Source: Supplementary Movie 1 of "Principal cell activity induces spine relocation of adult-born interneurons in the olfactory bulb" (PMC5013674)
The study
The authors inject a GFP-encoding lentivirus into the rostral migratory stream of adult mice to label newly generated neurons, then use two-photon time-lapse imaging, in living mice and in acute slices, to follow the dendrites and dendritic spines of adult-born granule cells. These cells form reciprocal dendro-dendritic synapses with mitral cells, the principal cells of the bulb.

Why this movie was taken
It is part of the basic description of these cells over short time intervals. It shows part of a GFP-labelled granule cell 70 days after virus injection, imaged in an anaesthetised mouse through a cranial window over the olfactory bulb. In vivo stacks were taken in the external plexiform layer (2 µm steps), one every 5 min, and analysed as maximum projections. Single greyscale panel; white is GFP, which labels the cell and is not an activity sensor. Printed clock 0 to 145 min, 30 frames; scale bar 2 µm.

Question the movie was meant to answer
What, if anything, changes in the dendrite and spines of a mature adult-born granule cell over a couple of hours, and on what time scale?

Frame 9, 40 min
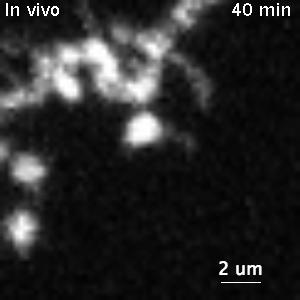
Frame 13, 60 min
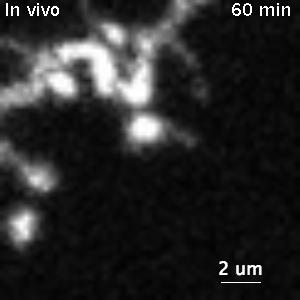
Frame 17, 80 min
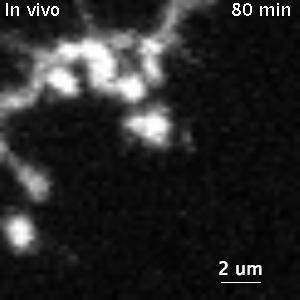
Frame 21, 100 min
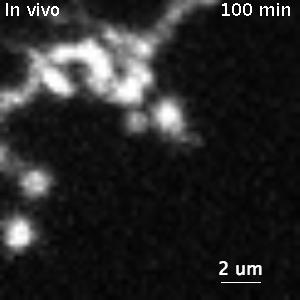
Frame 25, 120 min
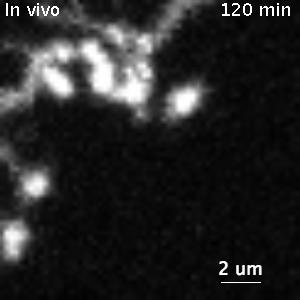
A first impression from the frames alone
The finger's tip seems to stay at one site while the spine head at its base moves away. Seen: from 40 to 60 min and again at 100-110 min, the finger's tip lies at nearly the same place relative to the field, within roughly 0.5 µm by rough reading. It wanders up to about 0.8 µm around 65-90 min, when the finger is patchy. The head carrying it moves about 2 µm between 60 and 110 min, so the finger swings from pointing sideways to pointing back and away from the travel direction. At 70-80 min only a distal spot remains visible near the tip site, as if the end persists while the shaft is too thin to see. By 115 min the finger is a short tail, and by 120 min it is gone. Inference: the tip may be anchored, perhaps on a mitral dendrite, and the finger pivots passively around that contact until it is released. A free filopodium would be expected to travel with its base. The notes suggested the tip might hold something, but did not use the head's movement to test it.

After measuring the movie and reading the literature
A spine's finger points back as it moves
As one spine head on a nerve cell slid about two micrometres, the end of its thin finger started and finished within about half a micrometre of the same spot but strayed by up to a micrometre in between, so it may have been held there, or a finger may just have regrown there.

Spines of adult-born granule cells extend thin filopodia from their heads, and the source paper argues that the head later moves toward where these grew. The first reader saw a finger whose tip stays put while the head leaves, and inferred an anchored tip. This is one finger on one spine with one relocation. It does not repeat in the one other movie, where the tip moves more than the head. Nothing in the movie labels what the tip touches, depth is lost in projection, and no cut was made: anchoring cannot be tested here.

What is seen. The finger stands 16-30 noise standard deviations above background in all 15 frames from 40 to 110 min. It turns from about -15° to -75° and is gone at 115 min. Between 40-60 and 100-110 min its mean tip position changes by 0.3-0.5 µm, against 1.8 µm for the head centroid. That small change is close to the registration uncertainty, 0.25-0.35 µm. From 100 to 110 min the angles lie within 7° of a fixed-tip prediction.

What goes against it. At 85-90 min the tip is 0.9-1.1 µm away, and the finger already points -45/-48° where a fixed tip predicts about -25°. Roughly half the swing thus precedes the head's main jump and is not passive pivoting. My first tip finder was confined to a box; without it, late tips lie 0.28-0.76 µm from the site. The finger's base on the head outline moves little more than the tip (rms 0.50 against 0.41 µm, and 0.27 against 0.26 µm at 100-110 min). The first reader's base was the head centre, which exaggerates the contrast. A finger pointing anywhere on the open side would match the site this well in 4-8% of cases, before allowing for the site having been picked afterwards. The 70-80 min spot keeps a dim bridge to the head, and the 65 min signal may belong to a second filopodium.

Mean filopodium lifetimes of 12-15 min make one 70-min filopodium unusual; regrowth or a trailing tail is a serious alternative.

The paper shows this finger, arrowed, in Fig. 1d; its tracking follows heads, and I found no tip-versus-base analysis. Nearest is Weinhard 2018, with stable filopodium contacts and heads moving to the tip. What remains is one head that ended about 2.9 µm from its finger's tip site. Endpoints roughly confirmed; a still tip not confirmed; anchoring undecided.

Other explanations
1. One filopodium held firmly at its tip from 40 to 110 min and pivoting passively (first reader's inference): about 10%. For: endpoint coincidence, 100-110 min angles. Against: 0.9-1.1 µm excursions at 85-90 min, swing before the head's jump, and group-mean filopodium lifetimes of about 12-15 min (Fig. 2i) against 70 min here.
2. Successive independent filopodia, or a trailing tail of the moving head, ending near the same place by chance: about 30%. For: patchy signal at 65-80 min, short lifetimes, chance level 4-8% for the endpoint match, tip rms about equal to base rms. Against: angle changes progressively from 85 to 110 min and a bridge to the head is present in every frame.
3. Identity swap with the upper branch's filopodium at 65-80 min: about 10%. For: that finger curves to within roughly 1-1.5 µm of the site at 45-55 min, and is the better-joined source at 65 min. Against: from 70 min it reaches no lower than about y = 70 px, and it cannot explain 85-110 min.
4. Drift or projection: about 5%. In-plane drift is small, but motion in depth is hidden by the projection and could mimic either a still or a moving tip.

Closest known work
Nearest: PMC5964317 (Weinhard 2018, passages opened). In hippocampal slice cultures 5 of 21 microglia-induced spine head filopodia were followed by head relocation to the filopodium tip (lifetimes 27 vs 12 min), and in two cases the filopodium made stable contact with a neighbouring bouton, once with the head staying put. Same: stable filopodium contact, head relocation. Differs: there the head goes to the tip.
PMC5013674 (source, opened): same spine and finger; relocation toward filopodia; no tip-versus-base tracking found.
PMC4840984 (passages opened): spine head protrusions, mean lifetime 16 min, a stabilised subset; no moving base in the passages.
PMC9895827 (review, passages opened): long-lived spinules on neighbouring boutons, spinules as structural anchors.
PMC3788765 (passages opened): filopodium-filopodium contacts in culture.
PMC6689027 (not opened; abstract only): adhesion of filopodium tips under pulling force, non-neuronal.
Left as new: one example of a finger pointing back toward its earlier tip region while the head leaves; tethering itself is not shown.

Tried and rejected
First automatic tip finder mixed in the upper filopodium; replaced by connected components at four thresholds. That finder was limited to a lower-right box, which favours a still tip, so a polar finder without a fixed box was run: the effect is weaker (late tips 0.28-0.76 µm off site). It still searches only the open side of the head. The old head remnant also shows as a protrusion at -140 to -150° from 90 min on and was excluded. Until 95 min the 'head' centroid includes that remnant. Phase-correlation drift on the upper-right branch jumped by 9-10 px and was discarded; template matching on that branch was also poor. Positive control: the upper filopodium's tip gives 1.21 µm rms over frames 9-18, so a moving tip is detected. 'Isolated spot' at 70-80 min rejected. The 0.3% chance withdrawn in favour of 4-8%. Automatic tips in Supplementary Movie 2 failed in several frames (frame 12); only frames agreeing with the visible finger were used.

